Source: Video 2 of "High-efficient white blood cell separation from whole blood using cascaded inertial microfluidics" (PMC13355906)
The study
The authors build a microfluidic chip with two sinusoidal channels in series (200 µm wide, 40 µm high) and test whether flow-induced (inertial) forces can sort blood cells by size without labels. The first channel is plain; the second has semicircular concave micro-obstacles (75 µm radius) in its walls. Each stage ends in a bifurcation region with a middle outlet and side outlets; the first stage's middle outlet feeds the second stage.

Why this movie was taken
To view human blood cells at the bifurcation regions. Whole blood, diluted 10 times in HBSS, is infused at 560 µL/min (Re = 77). It contains red blood cells (6–8 µm discs), white blood cells (8–12 µm, roughly spherical, about 1 per 1000 red cells) and platelets (2–4 µm). High-speed brightfield imaging; no colour marker identifies cell type. Two panels side by side, probably first stage left and second stage right (unlabelled in the frames shown). Frame interval and scale bar are not given.

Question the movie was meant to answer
How are blood cells distributed across the channel as they reach the outlets of each stage?

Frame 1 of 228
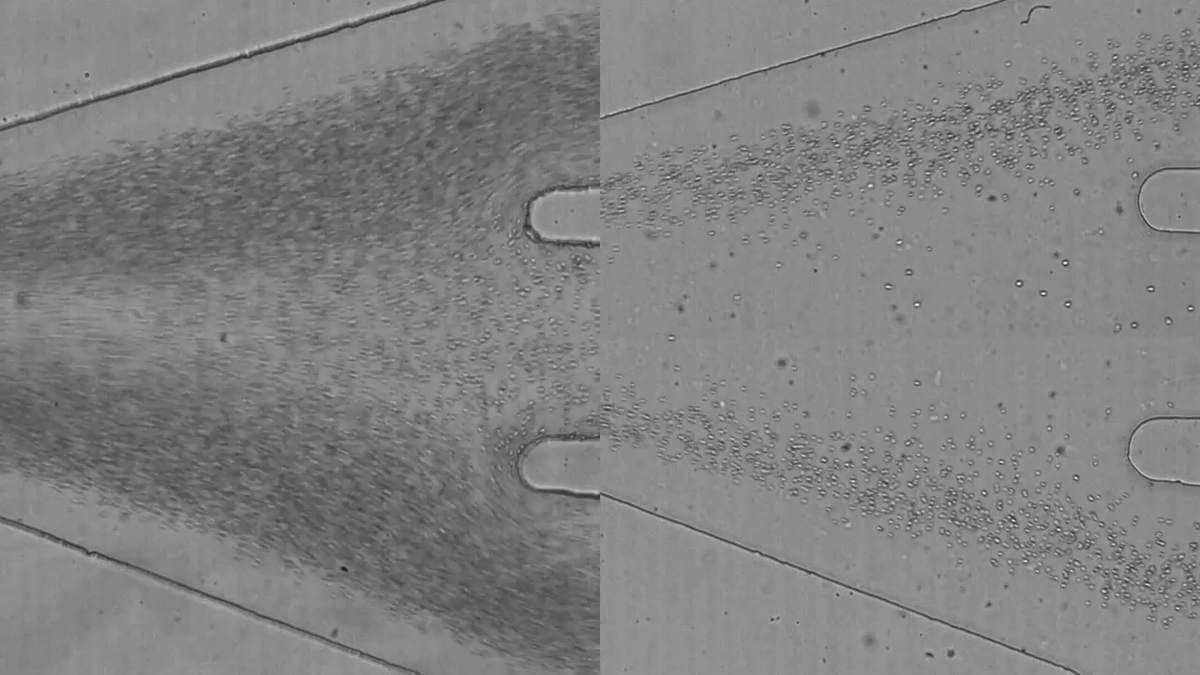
Human blood cells, diluted tenfold, are travelling through an expanding channel toward two dividers that split the stream into a middle outlet and two side outlets. Red cells vastly outnumber white cells, so the crowd is almost certainly red cells; platelets would be hard to resolve here. In curved channels generally, shear-gradient and wall lift compete with drag from secondary (Dean) flow. Lift rises more steeply with cell size than drag does, so large white cells can settle at different positions from small red cells. The experiment asks whether that difference carries them to separate outlets.

The cells are already unevenly distributed. In the left panel, probably the first stage, they crowd into two broad lateral bands, leaving cell-poor fluid along the walls and a sparser but still populated core that enters the middle outlet. Cells look streaked upstream and crisper between the dividers, as expected if flow slows where the channel widens. In the right panel, probably the second stage, far fewer cells arrive, consistent with many having left through the first side outlets. They form two narrower bands heading for the side outlets, while scattered round cells occupy the middle. Some of these may be white cells, but shape alone cannot identify them, and some dark specks may be stuck debris.

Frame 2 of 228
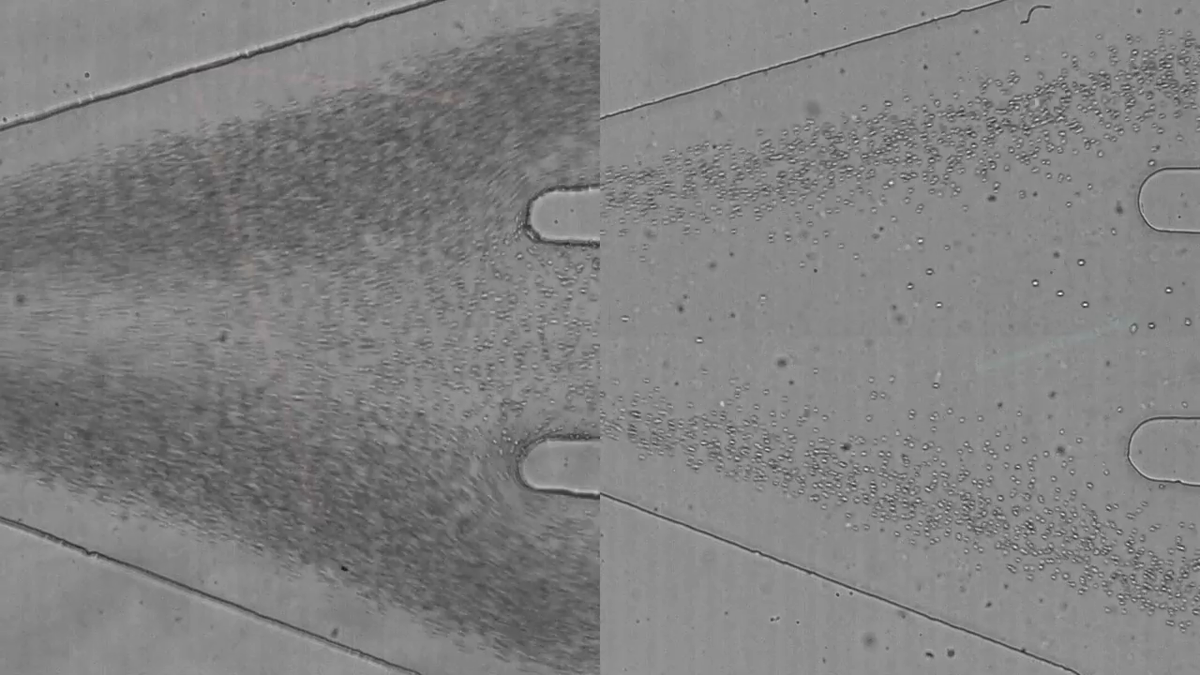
The cells are being carried by steady laminar flow, and their sorting appears to have been set upstream, since they hold their lateral order over this interval. In the probable second stage, the sparse round cells in the middle stream can be matched one to one. They advance toward the middle outlet almost as a fixed formation, with no visible crossing into the side bands. Cells far upstream travel nearly twice as far as those just before the dividers, which supports the earlier idea that flow slows as the channel widens. Weaker shear here probably also weakens lift, leaving little to shift cells sideways.

Several dark specks do not move, so they are stuck debris or dirt, whereas the round middle cells are truly suspended. Those are probably white cells, though size or staining would be needed to confirm it. In the probable first stage, cells are too crowded to follow individually, but both bands and the sparser core persist, indicating a steady distribution.

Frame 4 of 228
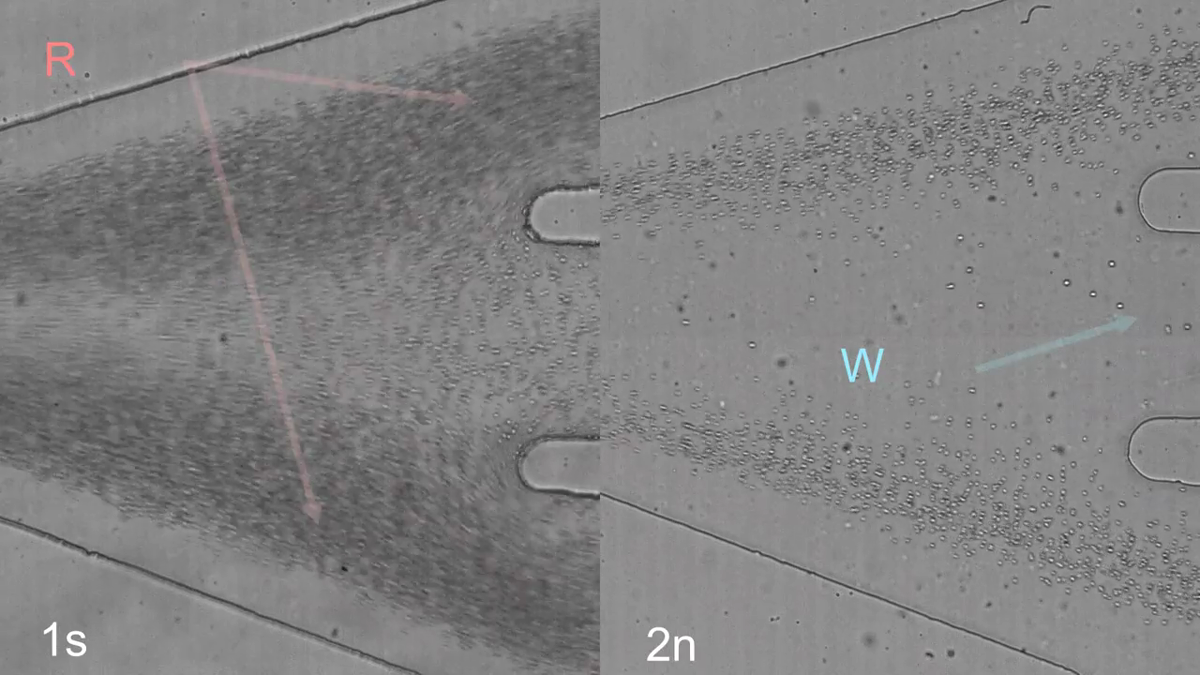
The cells keep their lateral sorting as they slow toward the outlets. In the second stage, the round middle cells advance again in the same formation, with the rearmost covering more ground than those nearest the dividers, and I see none join the side bands. The first stage keeps its two dense bands and sparser core.

The authors' labels now appearing settle which stage is which. They mark the first-stage bands "R" and the second-stage middle stream "W", evidently red and white cells. That is their reading, not a stain, but it fits the biology. The populated first-stage core probably carries leftover red cells along with white cells into stage two, where the red cells form the side bands. Middle cells there number roughly one per several dozen side-band cells, far above the one per thousand in whole blood. This suggests white-cell enrichment, although some middle cells could still be red cells.

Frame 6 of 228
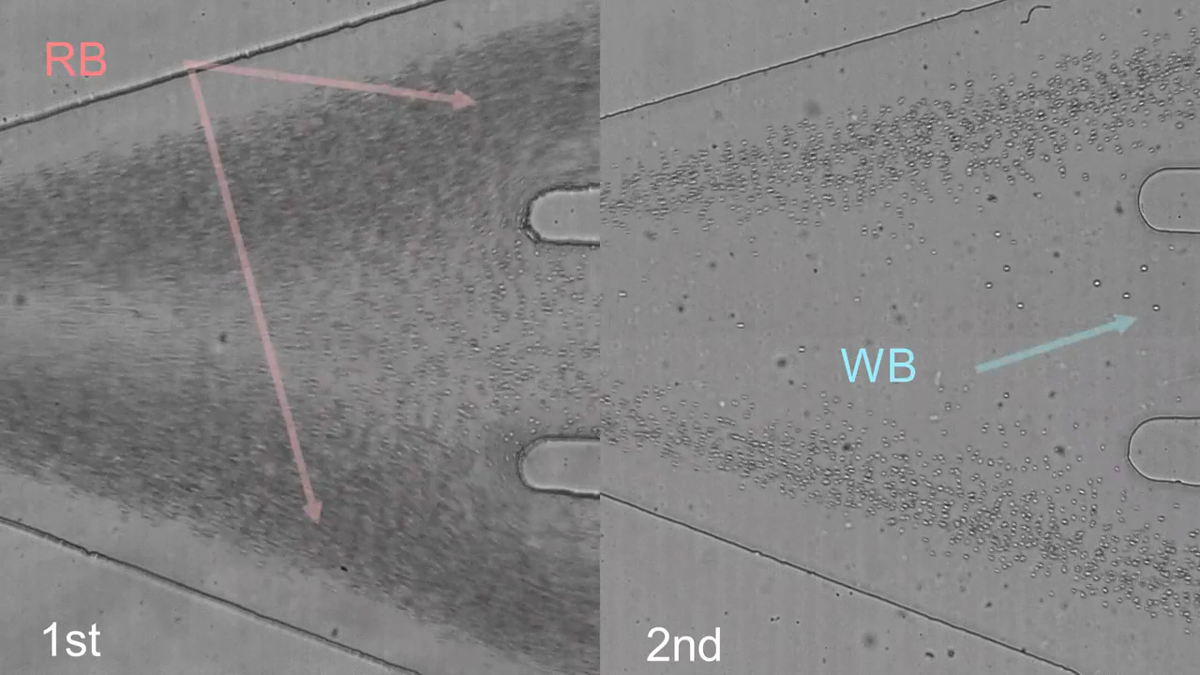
The second-stage middle cells, probably white cells, are passing steadily through the sorter. The two leaders have moved out of view into the middle outlet, while another cell arrives from upstream, also between the side bands. The cells remaining in between hold their lateral order. Those farthest upstream cover about one and a half times the distance of those near the dividers, so the followers close up on the leaders. Slowing fluid explains this without any attraction between cells.

These cells are still scattered over much of the middle stream rather than lined up in single file. The second stage therefore seems to keep them out of the red-cell bands without focusing them tightly. Only a few have been followed, so how consistently this happens remains open.

In the first stage, the dense red-cell bands and sparser core persist. The dividers separate streams that already differ, and I see no new sorting here.

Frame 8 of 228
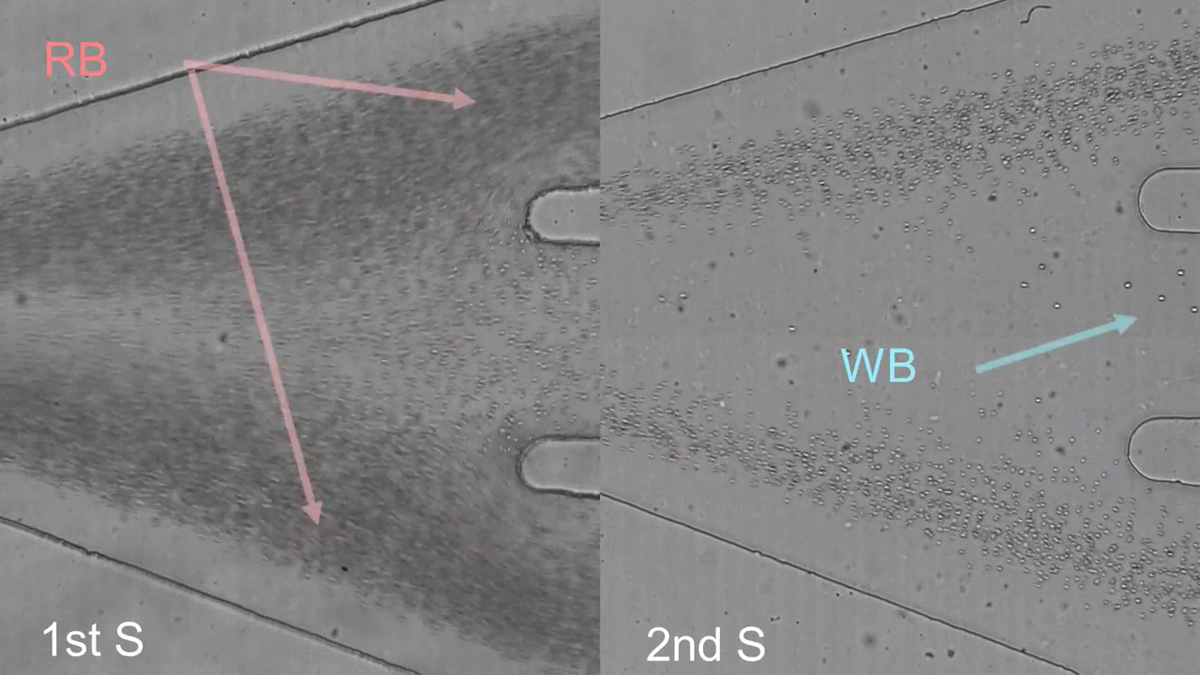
The probable white cells are moving into the middle outlet of the second stage without rearranging. Six round cells near the dividers keep their spacing and lateral order, and the leading ones now pass between the divider tips. These six all advance by similar amounts, so they are no longer closing up as I described earlier. The flow's slowing probably levels off here, where the middle outlet stops widening. Farther upstream, cells still travel up to nearly twice as far, and another has just entered from upstream in the middle stream.

The weak point is the inner fringe of the side bands. A few stragglers, probably red cells, lie roughly in line with a divider tip. Small differences in their starting path could send some into the middle outlet, so purity may depend on these cells, though I cannot see where they end up.

The first stage keeps its dense red-cell bands and sparser core.

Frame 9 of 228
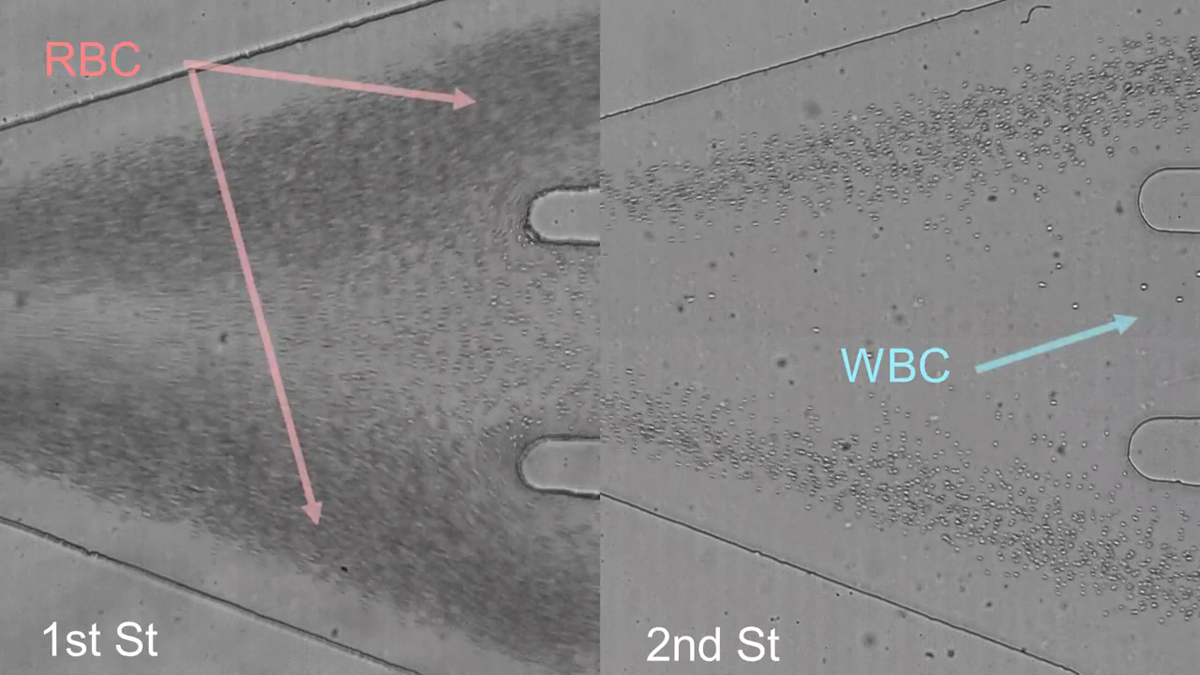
The cells are still being carried passively to the outlets, with the sorting already done. In the second stage, round middle cells, probably white cells, move about two cell diameters near the dividers and about three to four farther upstream, with almost no sideways shift. The foremost cell has left view in the middle outlet, and the others near the dividers keep their spacing, which supports the idea that slowing has levelled off there. Any inertial lift left in this wide region is too weak to move them noticeably over this interval.

One middle cell is travelling almost in line with the inner edge of a divider. Some probable white cells therefore also come close to the boundary between outlets, so recovery, like purity, may depend on this fringe.

The labels now read "RBC" and "WBC", confirming the authors' assignment but not each cell's identity. The first-stage bands and sparser core have not visibly changed.

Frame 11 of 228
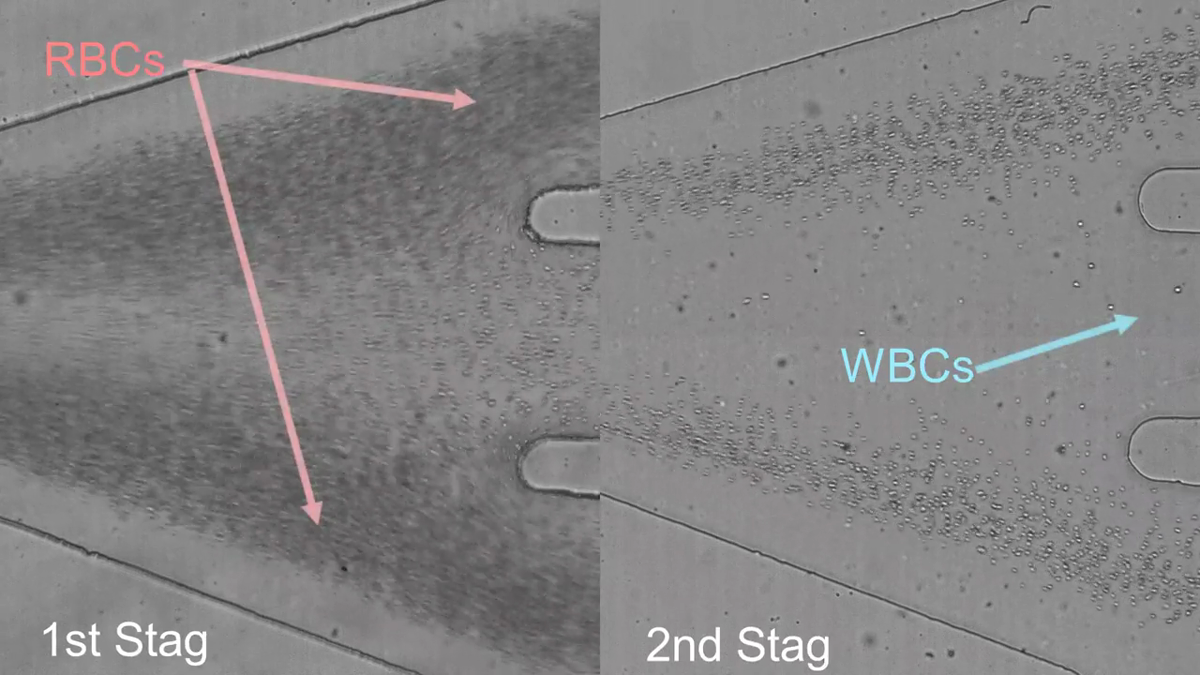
The cells at the second-stage outlet are still riding the flow passively, and their matched speeds hint at where they sit in the channel's depth. Four round middle cells near the dividers, probably white cells, each advance by nearly the same distance. Farther upstream, two neighbouring cells travel about one and a half times as far while keeping the gap between them. In a wide, shallow channel, fluid speed depends strongly on depth, so cells at mixed heights should pull apart. Their similar pace suggests that they share a height, or mirrored heights above and below mid-depth, probably set by inertial lift upstream. This view cannot show depth directly, and only a few cells can be followed.

The tracked cells barely move sideways and stay clear of the dense red-cell bands. The first-stage bands and sparser core persist, with only patchy fluctuations in crowding, so the sorting pattern remains steady.

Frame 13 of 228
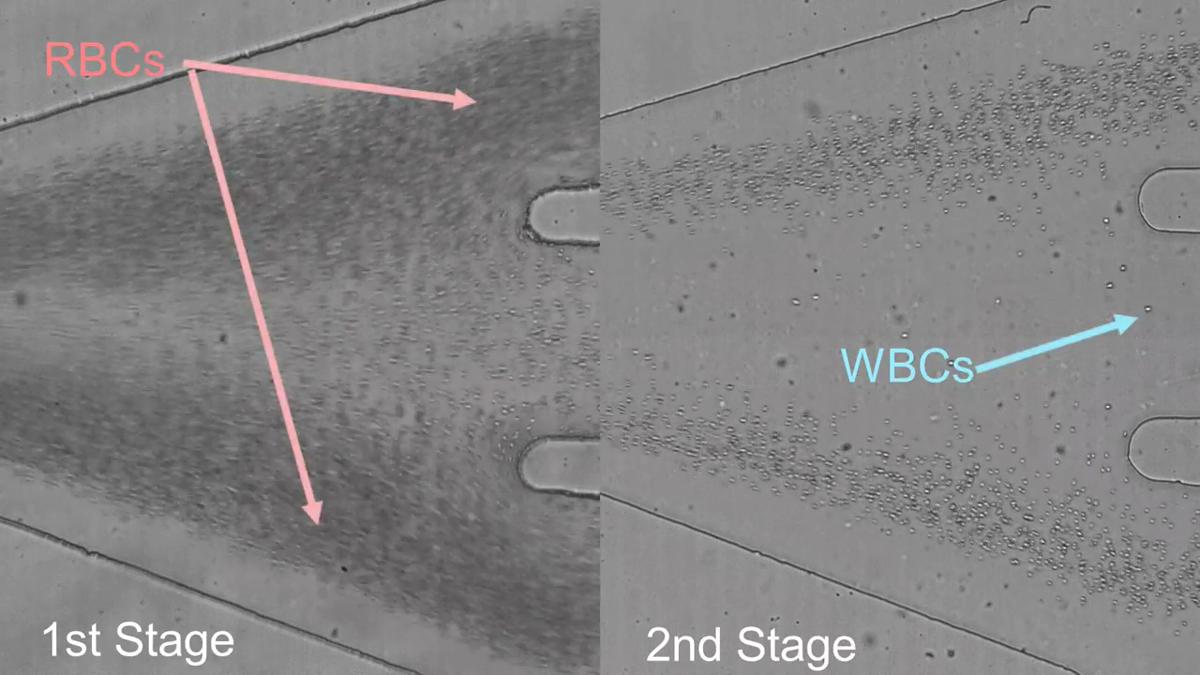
The second-stage middle cells, probably white cells, slow according to how close they are to the dividers. The cell nearest the midline goes about 1.4 times as far as the two in line with the inner edges of the divider tips, and two cells in between show slightly smaller advances than the midline cell. Fluid slows as it approaches a blunt divider and splits around it, which is enough to hold back the edge cells.

This slowing depends on lateral position and says nothing against the shared depth I suggested last time. The cells away from the divider tips still advance by similar amounts, and the two upstream neighbours keep pace with their gap intact.

The two edge cells barely shift sideways. One is heading almost onto a divider's inner corner, where a small deflection would decide its outlet; its fate is not yet visible. A leading cell has left view within the middle outlet. The first-stage red-cell bands and sparser core persist.

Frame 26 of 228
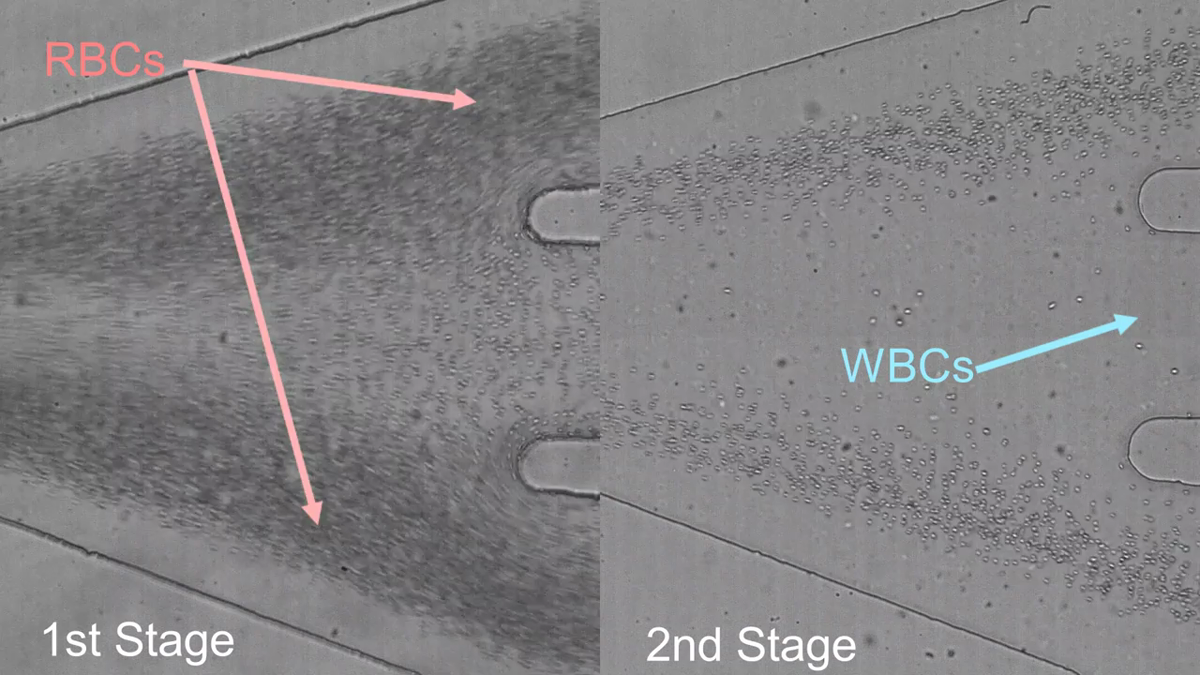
The sorter holds the same pattern while the cells within it are replaced, so the pattern belongs to the flow rather than to any particular group of cells. Both cells that had been travelling in line with the divider edges have gone into the middle outlet. The one aimed at a divider's corner slowed just ahead of it, then slid along its inner side. Fringe cells are therefore guided by the parting streamlines rather than caught on the tip.

In the second stage, other cells, probably white, have taken the earlier cells' place. Five travel upstream as a loose cluster slightly to one side of the midline, with a sparser stretch ahead of them. This uneven spacing may reflect chance arrival of rare cells, although hydrodynamic interactions upstream could also group them. The cluster is well clear of the red-cell bands, but stragglers still lie near the inner edge of one divider.

In the first stage, red-cell streaks bend around both divider tips, supporting the idea that flow parts there. The bands and sparser core persist; their crisper texture is probably video compression, not slower flow.

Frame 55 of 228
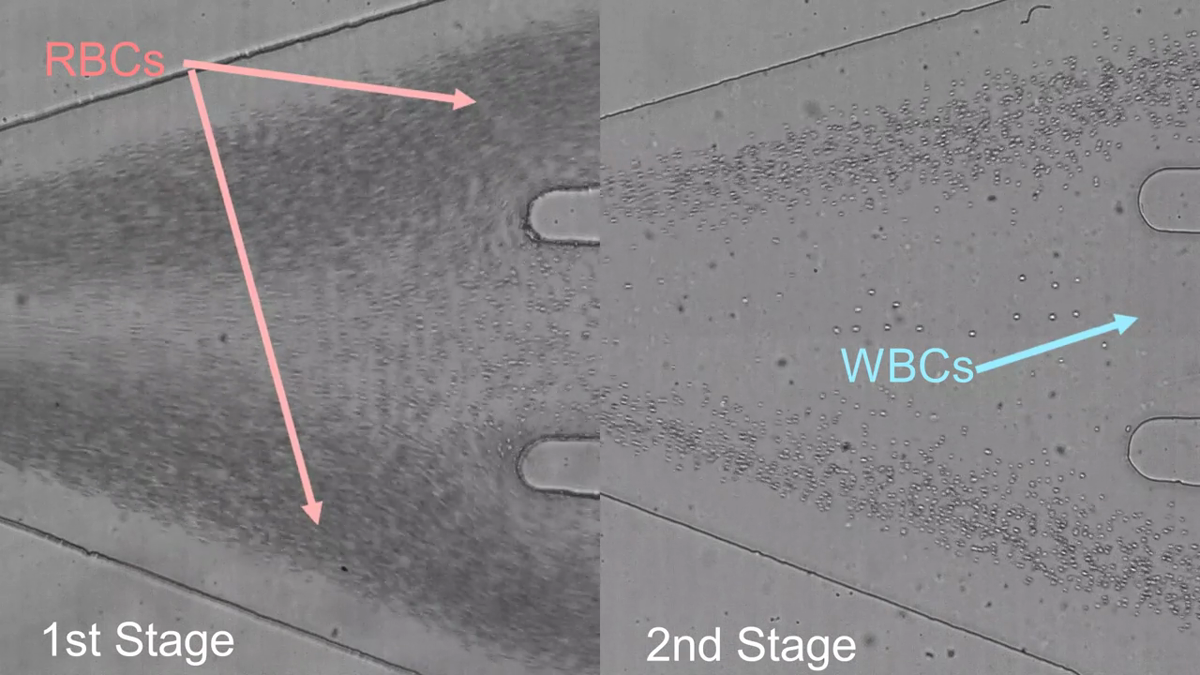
The sorter keeps working the same way while the supply of probable white cells comes in bursts. Just under twenty round cells now occupy the second-stage middle stream, compared with about ten before, most of them in two loose groups, one behind the other. A change in sorting is not needed to explain this. Chance could bunch a few rare cells, but a single burst cannot separate chance from grouping upstream. In the companion bead movie, inert 10-µm beads also arrive here in loose strings, so cell adhesion is not required.

The fuller sample also sharpens the lateral picture. The group nearing the dividers spans only about two-fifths of the middle opening, and clear fluid separates it from both red-cell bands. I earlier described these cells as spread over much of the middle stream, but this group is more central, leaving a margin against small deflections. A few stragglers, probably red cells, still travel just inside one band, roughly level with a divider.

The first-stage red-cell bands and sparser core persist, so the first stage still passes on some red cells for the second to remove.

